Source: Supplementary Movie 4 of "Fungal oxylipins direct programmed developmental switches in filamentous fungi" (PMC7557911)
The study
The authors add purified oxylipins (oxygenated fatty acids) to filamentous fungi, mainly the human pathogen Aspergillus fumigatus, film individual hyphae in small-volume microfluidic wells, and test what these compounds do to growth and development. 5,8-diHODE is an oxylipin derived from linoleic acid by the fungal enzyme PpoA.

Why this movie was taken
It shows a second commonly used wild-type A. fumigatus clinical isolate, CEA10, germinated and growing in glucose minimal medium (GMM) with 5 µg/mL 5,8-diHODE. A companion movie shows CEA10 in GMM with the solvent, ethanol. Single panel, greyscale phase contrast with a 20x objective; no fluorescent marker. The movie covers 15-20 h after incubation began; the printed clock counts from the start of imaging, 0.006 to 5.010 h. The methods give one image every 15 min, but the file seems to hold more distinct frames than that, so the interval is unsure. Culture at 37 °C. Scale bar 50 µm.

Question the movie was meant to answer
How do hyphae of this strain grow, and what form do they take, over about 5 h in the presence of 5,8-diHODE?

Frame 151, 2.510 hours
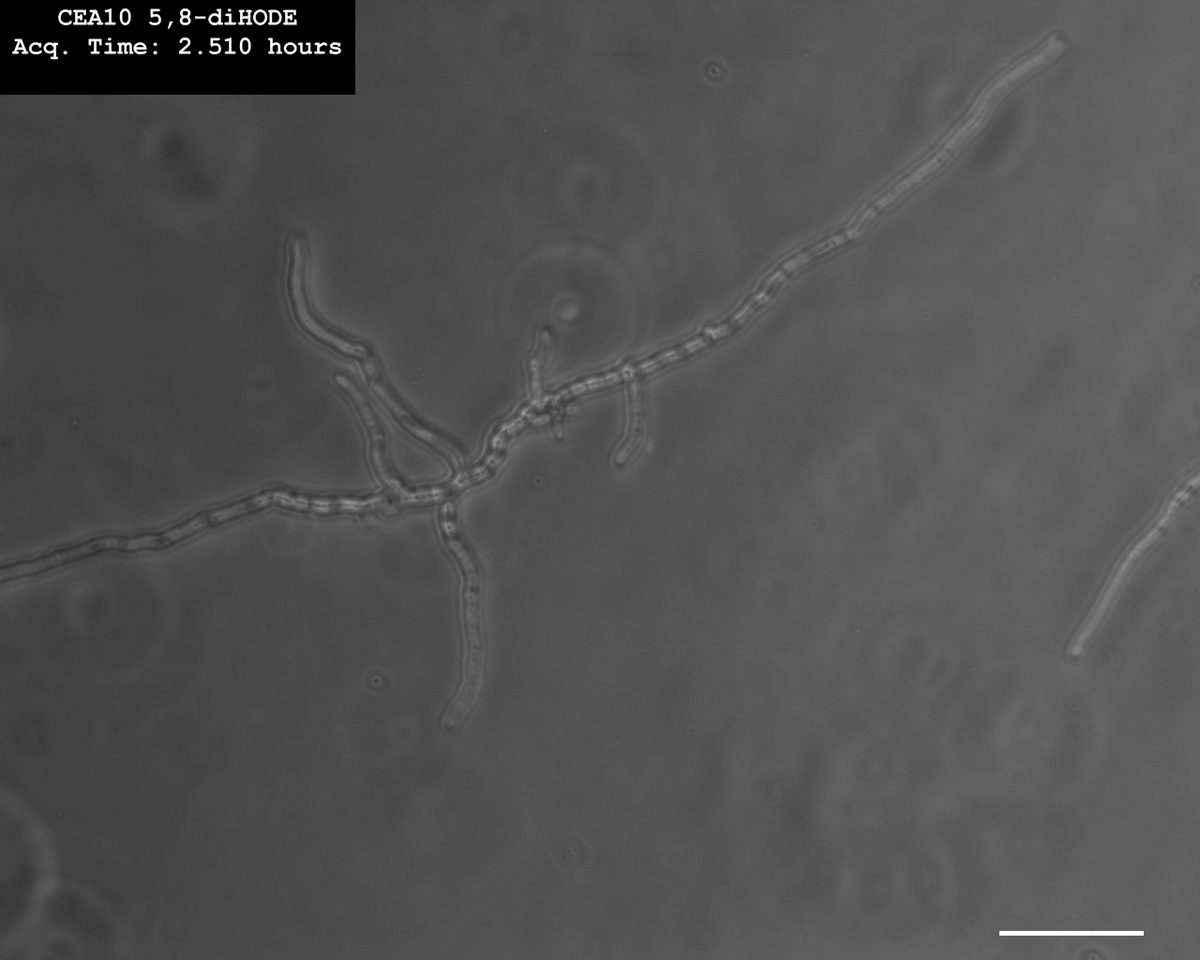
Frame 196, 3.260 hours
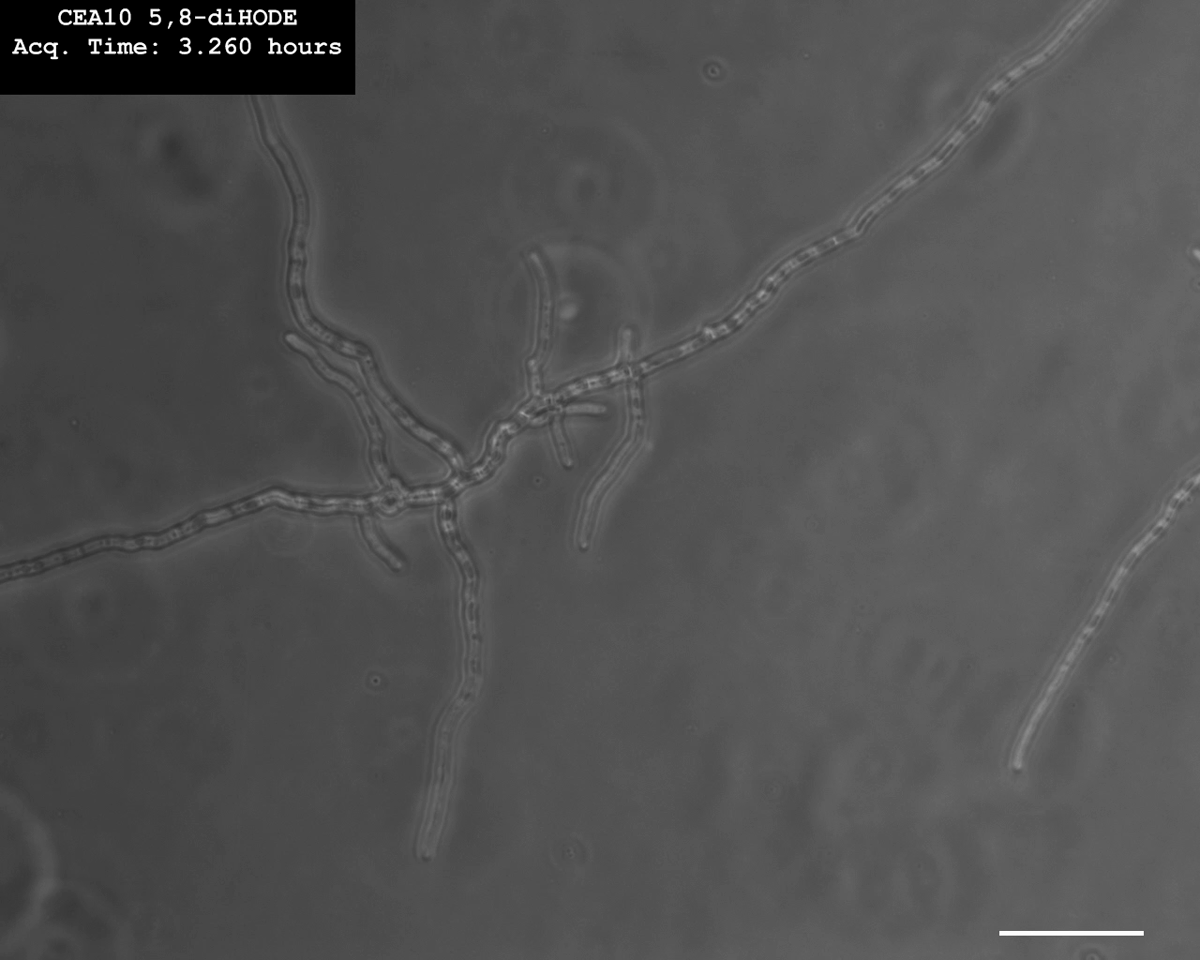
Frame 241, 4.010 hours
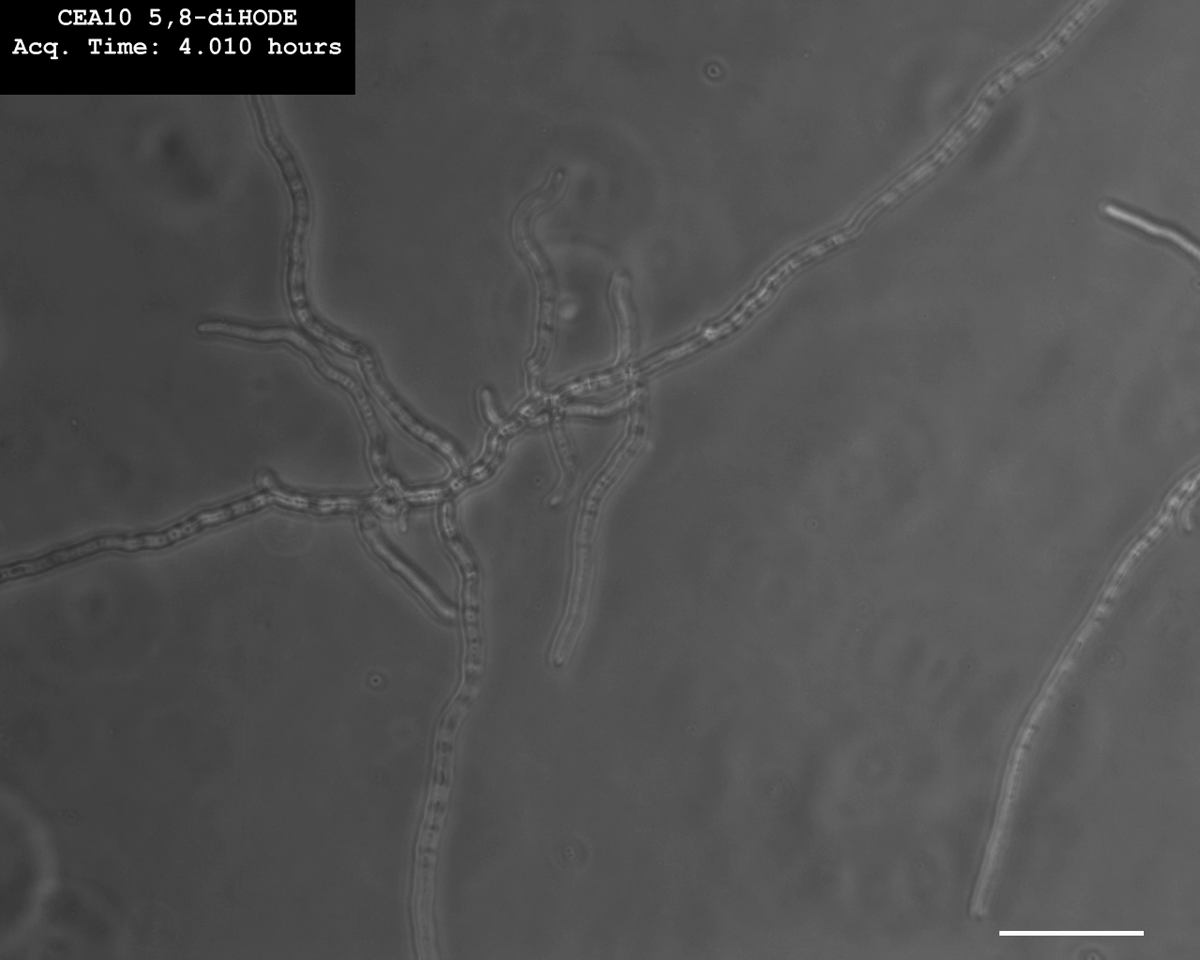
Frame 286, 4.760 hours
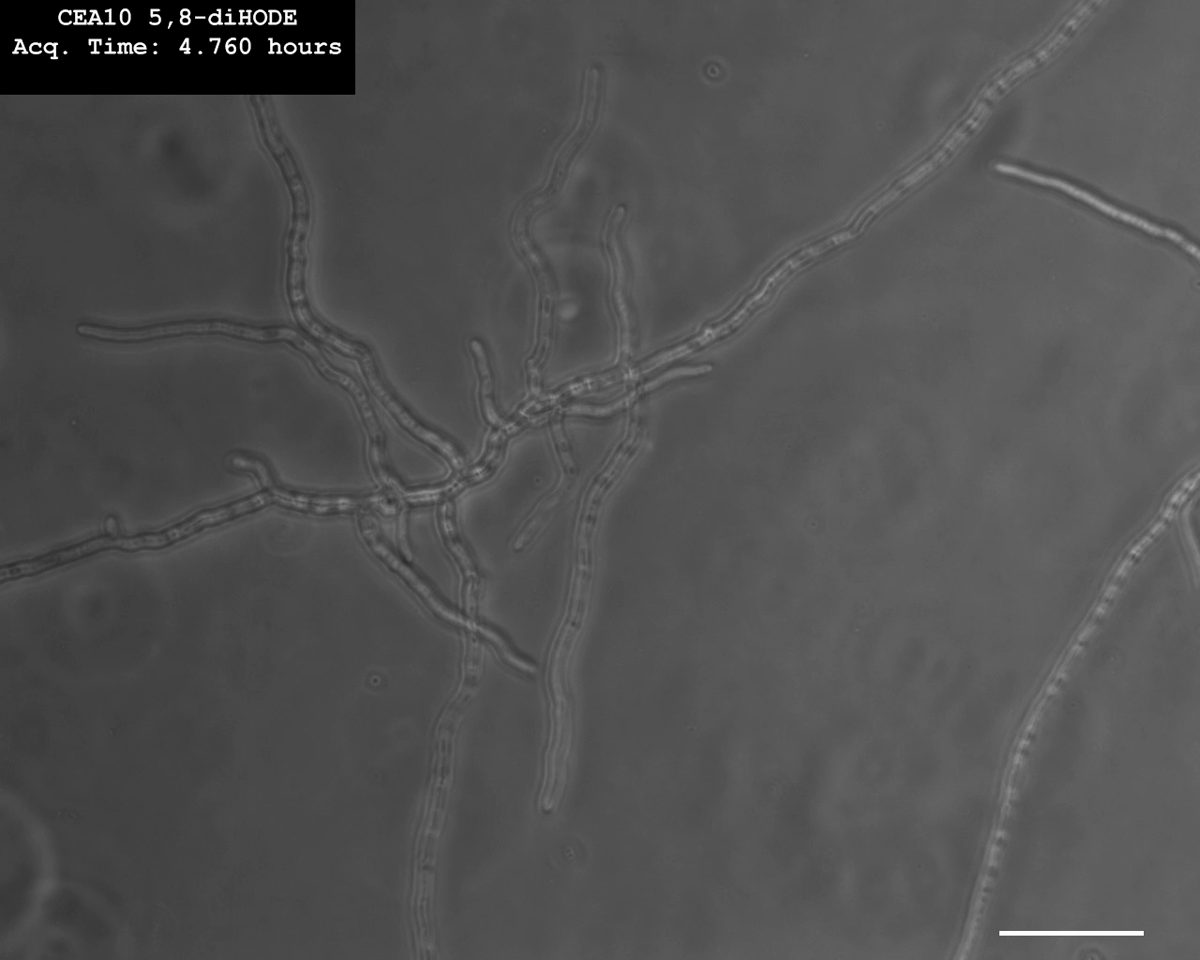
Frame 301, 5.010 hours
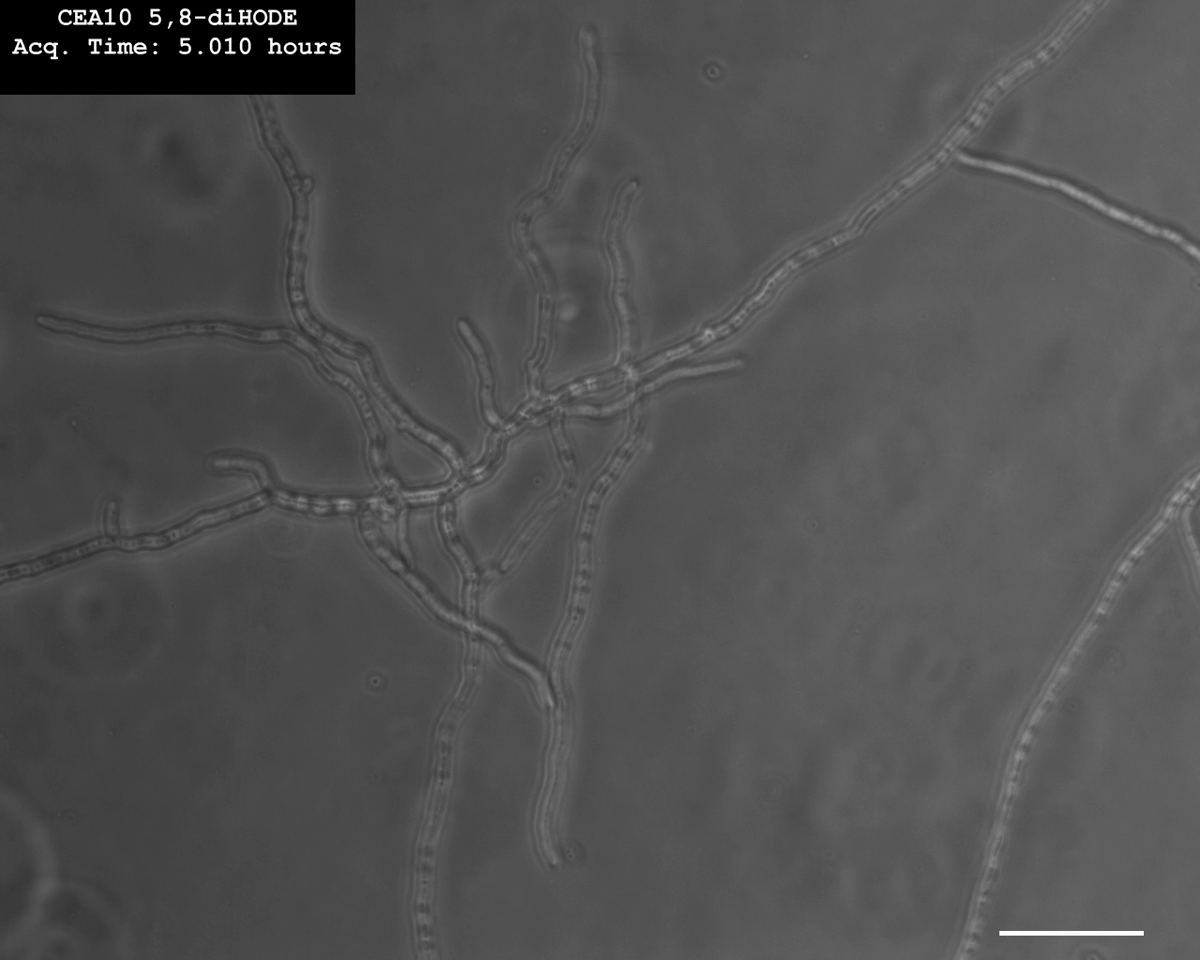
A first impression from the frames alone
The older lateral puts out a short peg exactly where a sister branch tip is arriving, and the two meet end to end. Seen: at 4.76 h there is only a slight bump on the older lateral. One interval later it is a peg of about 7-8 µm whose end meets the incoming tip, which advanced about 9 µm. Other contacts in this colony look like crossings or deflections, so this is the only one where the approached hypha answers with an outgrowth. Known: vegetative hyphae of several fungi fuse by homing tips or by a tip inducing a peg. Inference: this could be signalled self-fusion within one young colony, perhaps in an oxylipin-treated state. A chance branch beside a possible septum would look the same so far.

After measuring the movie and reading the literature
New side branch meets a passing hyphal tip
In the last frame a fungal filament has a new short side branch whose end touches the tip of a passing sister filament; this was seen once, the tip had not steered towards it, and a chance meeting of an ordinary branch is likelier than fusion, which this movie cannot test.

What cannot be settled comes first. Whether the two hyphae lie at one depth, adhere, stop or open a pore is untestable: there is no z-stack or cytoplasmic marker, and the film ends at contact. Fusion is neither shown nor excluded.

The event itself is real, once. At 4.76 h the older lateral carries a small bump; one image later an outgrowth of about 7 µm abuts, in projection, the tip of a sister branch that advanced 9.2 µm meanwhile. The file has 21 true time points, so contact rests on a single image.

Did the lateral answer the tip, or merely branch? Four counts or measurements favour branching. Two of three clear new pegs in the last half hour face no partner. None of four other late contacts or crossings in the colony shows a peg, although two of these first touch in the last frame. The incoming tip did not home: its heading stayed at 48-54 degrees below horizontal while the bearing to the bump fell from 42 to 33 degrees, and on its course it would have missed the bump by 5-6 µm. Lastly, the site was marked in advance by a stationary bright bar, probably a septum, from 3.51 h, 1.25 h before the bump; a partnerless peg elsewhere followed a similar bar by 1.0 h. The paper states that septa lie close to lateral branches and that the compound raises branching in this strain.

Some results go against that reading. The third new peg and an older branch showed no clear earlier bar, two other bars on the same lateral gave no peg, and the bars were first picked by eye. The bump arose on the facing side, when the tip was about 16 µm away, and the ends abut closely. With branching as frequent as here I expect very roughly 0.05-0.1 such chance meetings per colony, which is uncommon, though this one was selected after the fact. I put chance meeting at about 75%, induced fusion at just under 20%, and mere overlap at about 5%.

No answering peg was seen in the sampled frames of four other movies (0 of 4), one of them too crowded to be sure. Fig. 2, Fig. 5 and the text passages and supplements searched do not mention contact or fusion. The nearest fusion paper opened shows rare self-fusion, mainly between conidia, in A. oryzae by split GFP. One contact supports no general claim, and nothing ties it to the oxylipin. Interest is low.

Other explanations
(1) Peg induced by the approaching tip, as a start of self-fusion (about 20%). For: the bump appears with the tip about 16 µm away and on the facing side; ends abut at 301. Against: site marked before the tip came; no homing; 0 of 4 other late contacts answered; 2 of 3 new pegs partnerless. These do not exclude it: in peg induction the target need not be homed on early, induction could favour septa, and two of the four comparison contacts had no time to answer after touch. (2) Projection overlap of tips at different depths (about 5% as the whole explanation; compatible with the chance reading). For: different fringe patterns, and another hypha crosses this same lateral. Against: caps abut without overlap. (3) No peg, only the incoming hypha reaching the lateral: rejected, since the bump is on the lateral at 286 and a dark cap divides the two bodies at 301. (4) Drift or spliced frames: rejected.

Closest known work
Nearest: PMC7557911 (source, opened): same movie, increased branching, septa near branches; differs in not describing contacts. PMC5811552 (opened at passages): A. oryzae self-fusion shown by split GFP, low frequency, mainly conidial anastomosis early in growth; cites fusion between fluorescent strains in A. fumigatus. Differs: species, and fusion proven by shared cytoplasm. PMC5633613 (opened at passages): fusion genes and sclerotia in A. flavus. PMC3068686 (opened, search terms for pegs and homing gave no match): N. crassa fusion mutants. Not opened, search results only: PMC7223695 (A. fumigatus pheromone module), PMC7035296 (Podospora anastomosis rates). Tip-induced pegs in other fungi are general knowledge, not checked in a primary paper here. What is left as new: one unproven contact between a new branch and a sister tip.

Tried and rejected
Homing of the incoming tip: rejected by the track. Peg being only the incoming hypha: rejected. Duplicates, splices, drift: checked. Depth from profiles: inconclusive. Automatic peak picking on the kymographs missed the peg-site bar; the bar was read from the kymograph by eye and then measured at that place, so the site was not chosen blind. Bar before peg: failed at x110,y540, and the older branch near x270,y490 showed no clean central bar. Bars at y625 and y667 without pegs. Automatic hyphal length unreliable (text-box edge and spurs traced, some tips missed), order of magnitude only. No statistical test of bar-peg association was made; too few pegs.

